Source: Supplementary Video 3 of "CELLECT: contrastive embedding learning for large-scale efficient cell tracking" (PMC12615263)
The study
The authors built CELLECT, a deep-learning program that finds cells in 3D movies and links them over time. They test it on several tissues and compare it with other software, including the commercial program Imaris. Here it was trained only on worm embryo images.

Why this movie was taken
It is a test on crowded, moving cells. Fluorescent B cells (the label is not stated) were filmed by two-photon synthetic aperture microscopy in the inguinal lymph node of a living, anaesthetised mouse during germinal centre (GC) formation, one volume about every 34 s. The printed clock runs from 9 h 55 min to 10 h 49 min. Top row, each with XY, XZ and YZ views: left, B cell signal (white, scale bar 100 µm); middle, tracks of the last 10 min (yellow, dimmer is older); right, longer tracks coloured by time, 0 to 1 h. Bottom row: close-up of the signal (scale bar 25 µm; blue boxes mark selected cells), the same site as spheres from CELLECT and from Imaris, and position against time (XT) for each program. In these panels colours appear to denote track identity.

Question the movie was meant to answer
How do B cells move and behave in this tissue, and how do the two programs follow the same cells over time?

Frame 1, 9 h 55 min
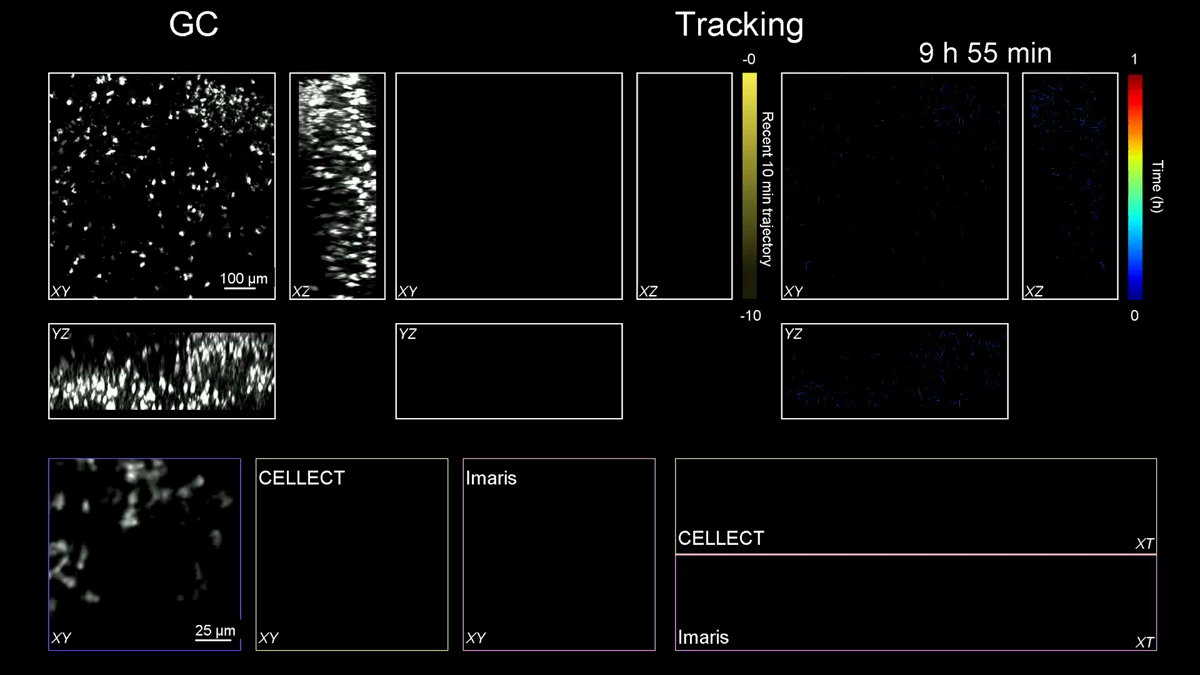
Labelled B cells occupy a living lymph node, where activated B cells gather in follicles and build germinal centres. From other work, CXCL13 made by follicular stromal cells draws B cells in through CXCR5. Within a mature germinal centre, they divide and mutate their antibody genes in the dark zone, then compete for antigen and T cell help in the light zone. This depends on constant amoeboid crawling, typically about 5–10 µm/min, so a cell might move 3–6 µm between volumes, less than its own diameter. Where cells touch, that is still enough to confuse neighbours, which is the challenge for both programs.

The B cells are unevenly distributed at this moment. One crowded cluster of small, closely spaced cells occupies a corner of the volume and reaches shallower depths, while elsewhere cells lie scattered and mostly deeper. The cluster is probably the forming germinal centre or part of a follicle, but no zone marker confirms this. In the close-up, rounded and elongated cells touch in chains and clumps around a sparsely labelled space; the elongation suggests crawling polarity, although stretching along depth is largely optical. Tracks have barely begun, so this frame cannot yet show speed, direction or confinement.

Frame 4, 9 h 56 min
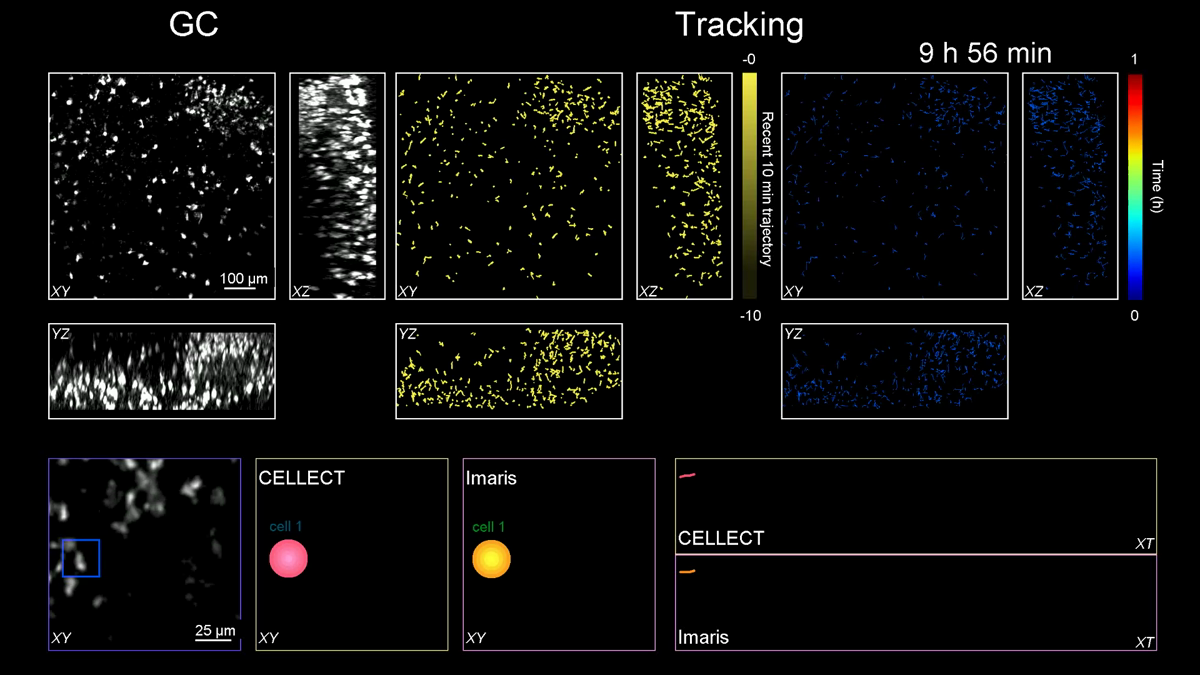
The B cells are moving individually through the node, both within the crowded cluster and among the scattered cells. After about a minute of tracking, short path segments fill both regions and point in many directions, even between close neighbours. A shift of the whole tissue would make the segments nearly parallel, so they mostly fit independent crawling, although segments along depth and in the densest part are less certain. From other work, B cells push an actin-rich front forward and use myosin II to pull up the rear, following the stromal network. Such searching could bring them past antigen and helper T cells, but neither is labelled here. The cluster itself does not visibly spread or shrink.

Cell 1 shifts only about 2 µm. It stays elongated, about 14 by 7 µm, while its long axis tilts slightly, so it is probably already polarised, or squeezed between neighbours, before it travels. Both programs follow it to within a few micrometres of each other, so this brief, easy stretch does not separate them. Longer paths are needed to tell wandering from directed migration.

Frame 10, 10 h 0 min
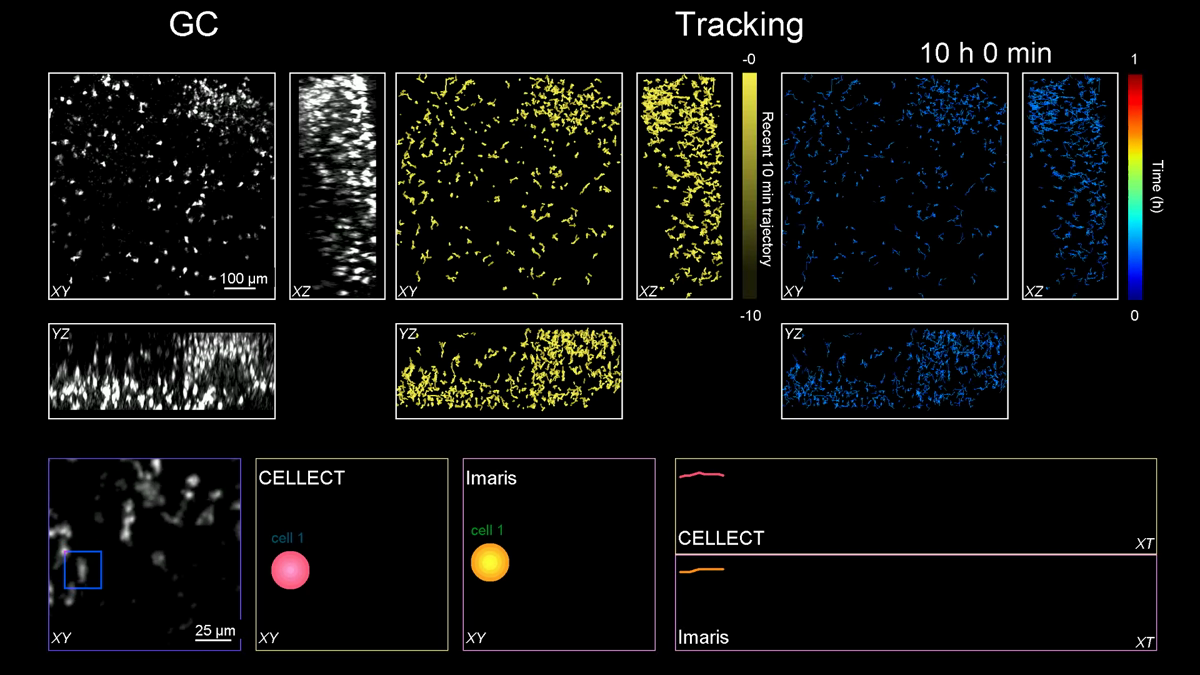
The B cells keep crawling and now visibly change direction. Over about four minutes, many short, nearly straight segments grow into bent or hooked paths, some a few tens of micrometres long. That suggests several micrometres per minute, within the known range for amoeboid lymphocytes. Neighbours still head different ways, which strengthens the case against tissue drift. The turns probably reflect cells rebuilding their actin front as they meet stromal fibres and other cells. The crowded cluster keeps its place and outline while its members move, so it behaves as a gathering of motile cells rather than a static clump; no cell is clearly seen crossing its edge, so exchange with the surroundings is not shown.

In the close-up, the clumped cells regroup into elongated columns. Cell 1 advances several micrometres, mostly in the last step. CELLECT follows it; Imaris lags toward adjacent cells, a separation of under one cell diameter that may be the start of an identity error or just a difference in centring.

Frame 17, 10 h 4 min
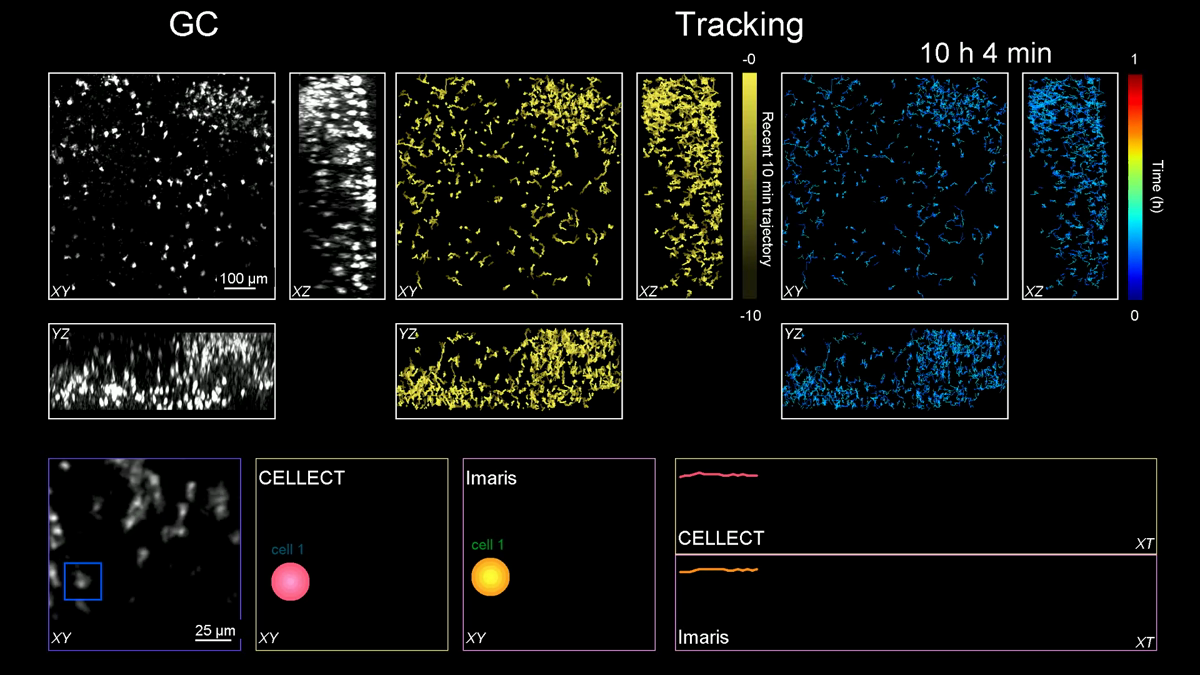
The B cells keep searching, and their paths now show both persistence and turning. After about nine minutes, many scattered cells have traced curves and hooks tens of micrometres long, including a broad arc, while others remain in short, kinked paths. This mixture fits a persistent random walk, with a polarised front lasting for minutes before the cell reorients. A lengthening path along depth suggests traffic between the sparse shallower tissue and the deep, crowded layer, although depth is less certain. The cluster stays in place while its members' paths overlap more.

Cell 1 advances only about 7 µm in-plane, slowing near the middle before moving on, and ends more compact than its earlier elongated form. It may be losing polarity while pausing; contact or antigen engagement is possible but not shown. Imaris draws level with CELLECT before separating slightly again, so its earlier lag now looks more like a centring or timing difference than a lost identity.

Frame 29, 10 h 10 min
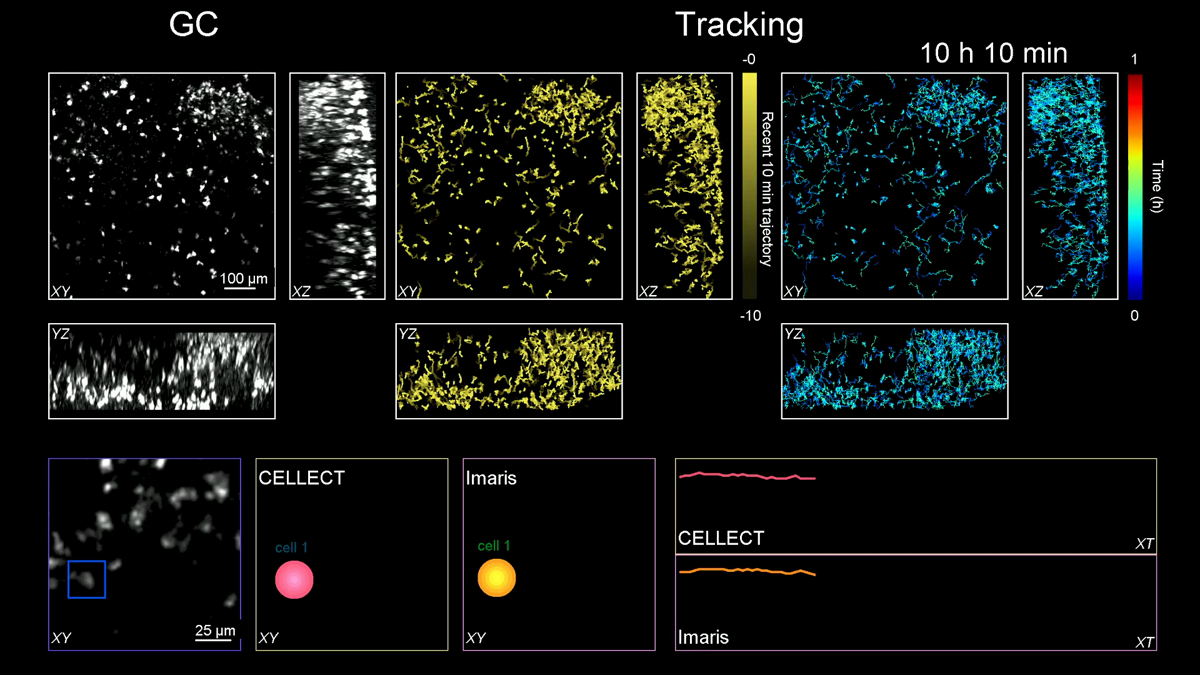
The B cells keep crawling, but cell 1 now barely travels in-plane. Over about six minutes it ends only some 3–4 µm from where it started, well under 1 µm/min net, while its outline stretches, rounds up and stretches again. So the compact shape noted earlier was not a lasting loss of polarity. Cell 1 is probably extending and withdrawing protrusions without gaining lasting traction; adhesion to stroma or contact with an unlabelled partner could hold it, or crowding could confine it. As it rounds near 10 h 8 min its signal falls to less than half and then partly recovers while neighbours stay bright, so some of its movement may be in depth, where this view would miss it. Nearby cells break up their elongated columns and re-form as a looser, branching chain of rounder bodies, so its pause is local rather than a tissue-wide arrest.

Across the node, the longer tracks keep adding turns and overlap, with no shared heading, and the crowded cluster holds its place. Recent paths now omit the first minutes, so shorter ones need not mean slower cells.

Both programs record a similar late wobble in cell 1 and end a few micrometres apart, which supports a centring difference over an identity error.

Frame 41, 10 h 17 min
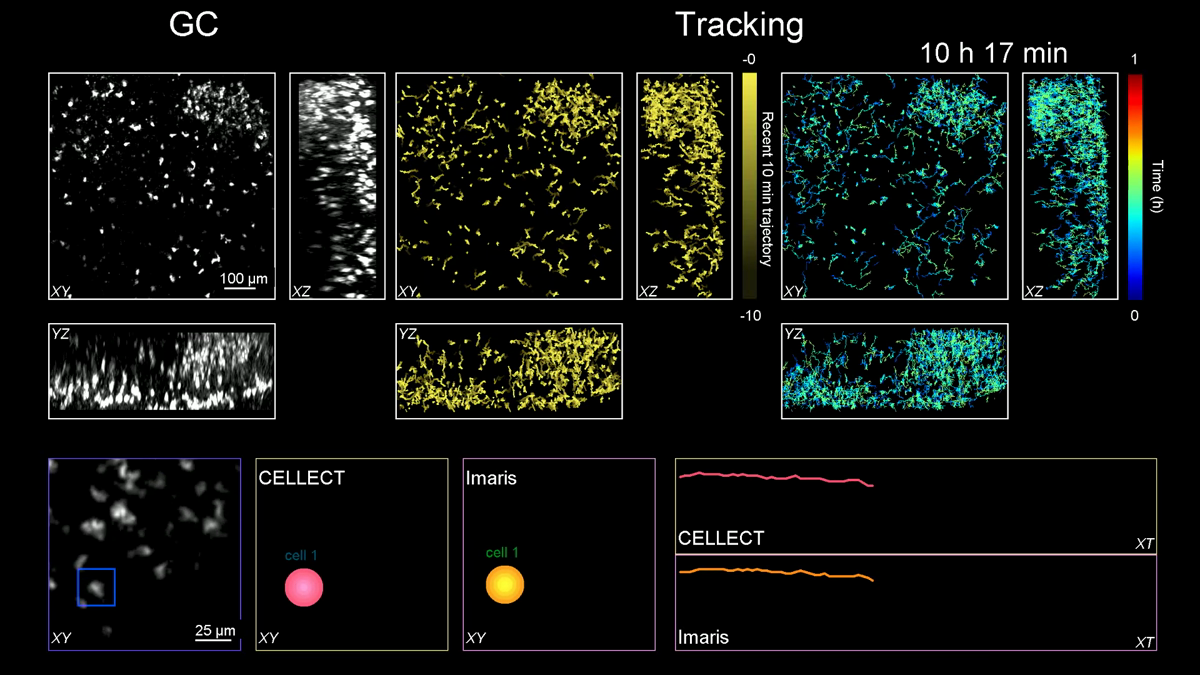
Cell 1 leaves its near-standstill and crawls again, in bursts. It covers about 6–7 µm in the first three minutes, holds or backs up slightly for about two, then advances about 5 µm roughly at right angles to the first burst. The earlier hold was therefore temporary, which argues against permanent trapping. Each burst probably reflects an actin front gaining traction, followed by a stall and re-aiming of polarity; release from an unlabelled partner could look the same. Its net speed, only about 1 µm/min, remains slow for a B cell.

Its neighbours separate from the branching chain into more discrete clumps, so those contacts look short-lived, although movement in depth could contribute.

Across the node, the ten-minute window has completely refreshed since 10 h 4 min yet still holds bent, variously directed paths, so motility is sustained under imaging. The crowded cluster stays put.

Both programs record this stop-and-go. Their offset is mostly 3–5 µm and widens to about 7 µm during the second burst before shrinking again, which favours a centring difference plus some lag in Imaris over a lost identity.

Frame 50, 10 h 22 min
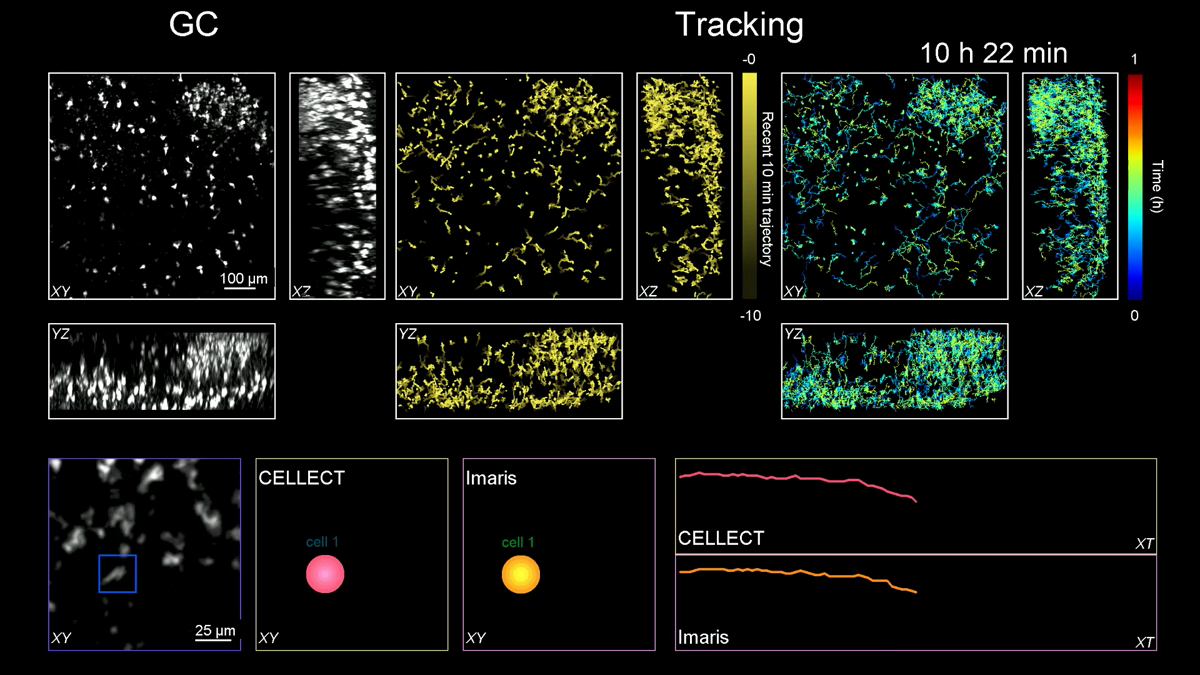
Cell 1 turns its stop-and-go movement into a sustained run. Over about five minutes it travels roughly 15 µm along a nearly straight path, about 3 µm/min and its fastest stretch so far, so the burst before 10 h 17 min was probably the start of this run. Its body mostly lies stretched along the direction of travel, rounding up briefly partway before lengthening again. That fits an amoeboid cycle in which actin extends the front and myosin II draws in the rear, with the polarity axis now stable. A chemokine cue or stromal fibre could guide it, but a random persistent phase would look the same.

Neighbouring cells join into elongated chains again, so their contacts keep changing. The crowded cluster stays put while paths within it continue to be replaced.

Imaris holds cell 1 still for about a minute, then jumps about 5 µm to catch up, while CELLECT advances steadily. The offset again widens as the cell speeds up, which suggests lagging localisation during faster movement, though both still appear to follow the same cell.

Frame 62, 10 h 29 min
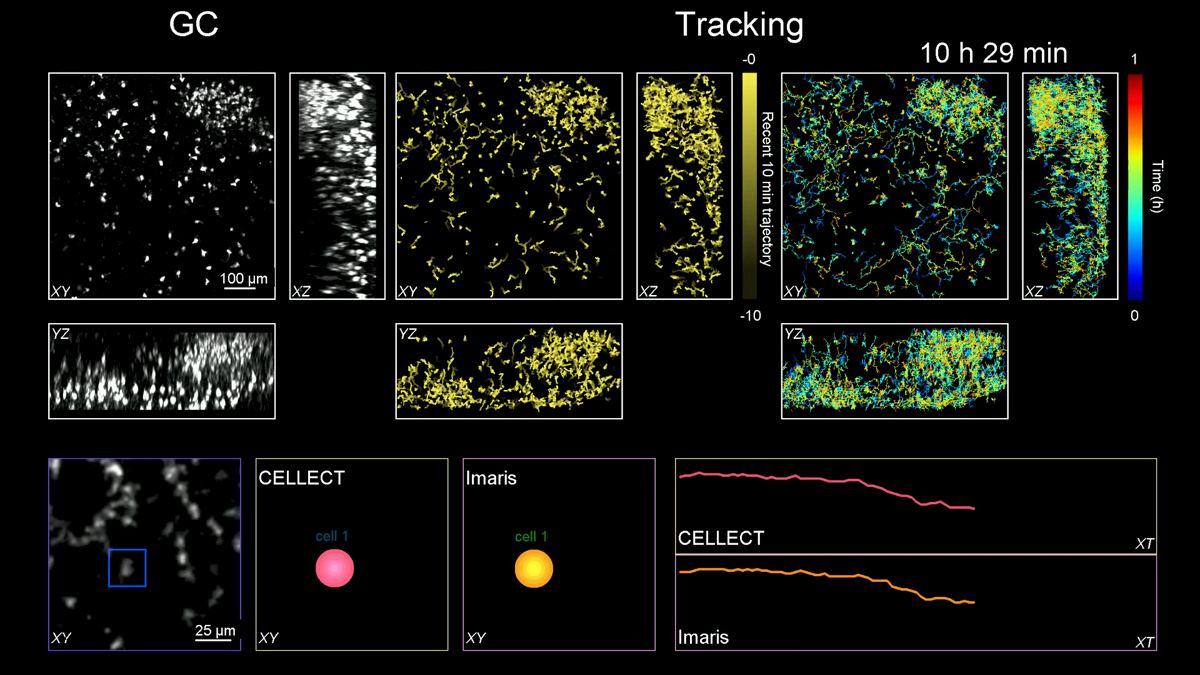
Cell 1 ends its straight run and pauses before setting off again. It gains another 4 µm in the first volume, then backs up about 3 µm by 10 h 25 min while its body rounds. Over the last four minutes it stretches out again and advances about 8 µm, at first along its old heading and then bending toward the clumped cells beside it, where it shortens. The front probably collapsed and polarity was then rebuilt, first on much the same side and later turned. A brief contact or obstacle could also cause this. The short run and the later turn fit a random persistent phase better than sustained guidance.

Neighbouring cells rearrange into a strand and a loose column, more evidence that their contacts keep changing.

After 34 minutes, fresh path segments still overlay older ones inside the crowded cluster, with no general outward streaming. Its members probably keep moving but are mostly retained; in other work, S1PR2 signalling, which opposes migration toward S1P in the outer follicle [PMC13720956], and EBI2 downregulation help hold B cells in germinal centres.

Imaris jumps about 5 µm early, then keeps an offset of some 4–6 µm, with both programs recording the slowdown.

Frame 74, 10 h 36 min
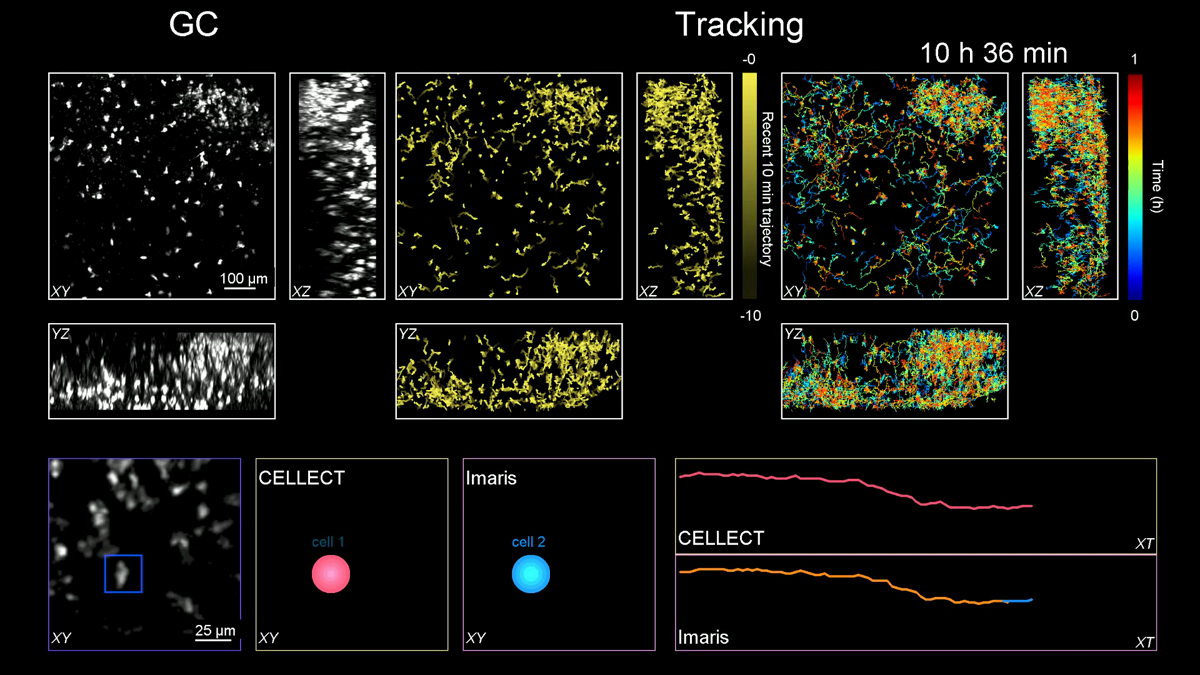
Cell 1 stops advancing and takes on a two-lobed shape. A thin tail behind it fills out from about 10 h 30 min, and by 10 h 31–33 min two similarly bright lobes lie 7–10 µm apart, joined by a dimmer waist. By 10 h 36 min they have closed up into one elongated body about 20 µm long. The lobes together shift back only 2–3 µm, so the cell mostly holds its ground. It may be moving its contents through a narrow waist into a swollen rear, as a crawling lymphocyte in a tight gap can. Its summed signal roughly doubles, however, so a second B cell rising in depth to lie against it is also possible; a change in cell 1's own depth could brighten it too.

Around it, the strand breaks into separate bodies while a column of touching cells persists, so contacts differ in how long they last. New path segments increasingly cover older ones inside the crowded cluster, supporting continued movement with retention.

At about 10 h 33 min Imaris shows two spheres some 7 µm apart, "cell 1" and a new "cell 2", matching the two lobes, and then keeps only cell 2. CELLECT keeps one cell 1, but its centre steps almost 7 µm, from the front lobe to midway between the lobes, much farther than the body moves. If this is one B cell, Imaris has broken its track in two; if there are two, CELLECT has merged them.

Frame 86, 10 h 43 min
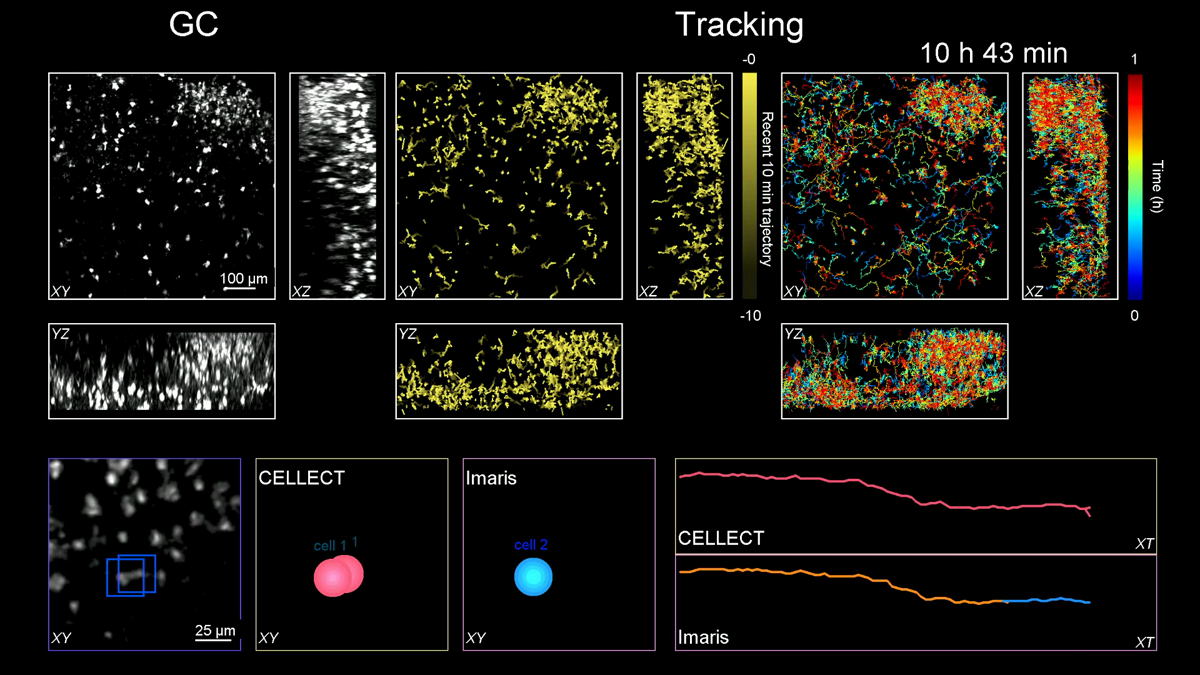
Cell 1 rounds up and then becomes two-lobed again, as a dividing cell would. It barely travels, and by 10 h 38 min its elongated body has shortened to a nearly round one. A dim, narrow extension then grows from one side and brightens at its tip. By 10 h 42–43 min two similarly bright lobes lie about 11–12 µm apart, on an axis roughly at right angles to the former one. Rounding, little travel, then two-lobed lengthening fits mitosis: in other cells, cortical actomyosin rounds the cell, the spindle separates the chromosomes and a contractile ring pinches the cytoplasm [PMC3763371]. The uneven start, a thin extension beside a body that stays round, is less typical of that even stretch. With no chromosome marker, and a two-lobed shape already seen ten minutes earlier that closed up again, a protrusion or two touching cells sliding apart remains possible. The summed signal falls by about a quarter at most and then recovers, as either one cell splitting or two parting would allow.

CELLECT splits the cell into two linked spheres and forks its track, while Imaris keeps one "cell 2". Elsewhere, paths keep renewing and the crowded cluster holds its place.

